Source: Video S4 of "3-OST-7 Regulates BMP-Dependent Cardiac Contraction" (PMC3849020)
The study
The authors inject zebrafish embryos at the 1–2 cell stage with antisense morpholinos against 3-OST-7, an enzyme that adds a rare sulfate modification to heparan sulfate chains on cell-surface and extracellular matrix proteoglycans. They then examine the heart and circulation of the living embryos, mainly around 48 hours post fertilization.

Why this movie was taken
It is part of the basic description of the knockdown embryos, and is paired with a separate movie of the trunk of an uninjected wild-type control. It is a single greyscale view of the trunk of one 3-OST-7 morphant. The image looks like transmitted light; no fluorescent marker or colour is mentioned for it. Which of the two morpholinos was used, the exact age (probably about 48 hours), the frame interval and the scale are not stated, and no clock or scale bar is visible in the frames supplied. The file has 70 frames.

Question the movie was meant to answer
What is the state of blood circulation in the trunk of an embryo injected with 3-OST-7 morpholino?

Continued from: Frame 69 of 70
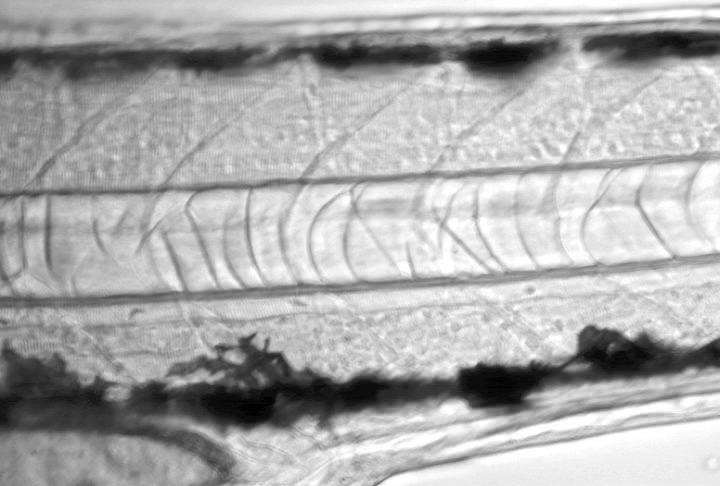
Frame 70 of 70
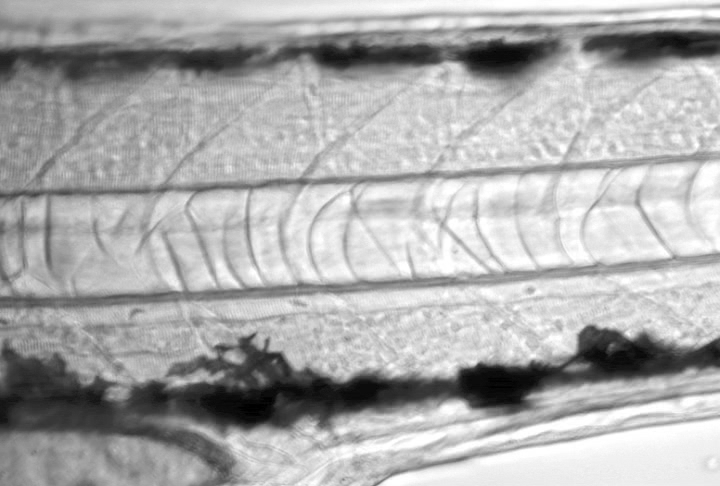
The morphant's circulation shows no new change: the aortic blood cells, including the hooked one toward the head, keep the same place and shape as at frame 69, and so do the intersegmental bodies. Cells turning in moving plasma would hardly freeze together in every detail, so this is a repeated video frame and not a pause in flow. It cannot show whether the stronger push at frame 69 continued, or whether the cell at the mouth of the arterial branch turned up it.

Over the whole movie, the aorta carries a few separated cells tailward in shared surges, probably driven by the heart. Most of those reaching the arterial intersegmental branch turn up it; others come down the neighbouring venous branch and run headward in the cardinal vein. The loop is therefore open, and venous return is shown. A blocked or unformed trunk circuit is not the explanation for the sparse traffic here. A weak heart, too few circulating red cells, or cells held up elsewhere could each explain it; the trunk alone cannot distinguish them.

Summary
The heart normally drives blood tailward through the dorsal aorta, beneath the notochord, and veins return it. In this morphant the whole trunk loop is open but carries very few cells. In the aorta, two cells move tailward together from the first frames. At frame 29 they part: one, probably the follower, climbs an arterial intersegmental vessel, and the other continues along the aorta, covering nearly two somites between frames 24 and 70 with no clear backward slip. A third cell lingers at a more head-side branch from frame 6 to 19, then climbs it.

New aortic cells appear near the head from frame 36, and about four are followed. Two turn up the same arterial branch, at frames 59–61 and 69. In the neighbouring intersegmental vessel, cells descend from the dorsal trunk, join the posterior cardinal vein and run headward throughout the movie. Aortic cells surge together at frames 41, 49, 59 and 69 and slow between, which fits a heartbeat. Every second or third frame is new and the rest are repeats, so complete holds are not pauses in flow. In a further venous branch toward the tail, one cell descends slowly and nearly stops beside the notochord after frame 36. Muscle and notochord do not visibly change.

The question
Trunk circulation is present and complete, but very sparse and probably weakly driven. Frames 1–26 show tailward aortic flow, frames 29–36 a cell climbing an arterial branch, frames 24–54 cells descending a venous branch into the cardinal vein, and frames 44–69 shared surges. The study's uninjected control differs sharply: its aorta holds dozens of cells in a single frame, against no more than about five here, and its cells blur into streaks during the fast phase. Both movies repeat frames in the same pattern, but the true frame interval is unknown, so absolute speed and heart rate are too. One morphant and one control do not show how typical this is. Since the vessels seen here are open, a blocked or unformed trunk circuit is unlikely to explain the sparse traffic. A weak heart would fit, as the study's companion heart movie is captioned as impaired ventricular contraction in a 3-OST-7 morphant, but too few circulating cells or pooling elsewhere is not excluded.

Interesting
First, the aortic body slows after passing the arterial branch, from about 0.18 to 0.10 somite per update, while four cells turn up that branch. Diverted flow may leave the aorta beyond it slow and almost empty. Work on normal larvae predicts that vessels nearest the heart would take most cells unless red cells briefly blocking each vessel even out the flow [PMC5747476]; with so few cells here, that balancing may fail. The slowing is clear, its cause is a guess, and the body could also ride near the wall. Counting labelled red cells entering each branch, with transfused cells to restore numbers, would test it.

Second, arterial and venous intersegmental vessels alternate and carry blood in opposite directions despite poor flow. In zebrafish, veins form when sprouts from the cardinal vein connect to these vessels [PMC6737902], so at least one such connection has formed and works. Confidence is high for the vessels followed. The nearly stopped cell in the next venous branch may mark an incomplete connection, with low confidence; vessel-labelled imaging with tracer angiography would settle it.

Third, surges 8–10 frames apart resemble the roughly 10-frame recurrence of sharp and blurred phases in the control's aorta. If both were filmed at one rate, the heart may beat at a near-normal rate but push less per beat. Confidence is low with so few samples per beat; high-speed movies of heart and aorta together would test it.

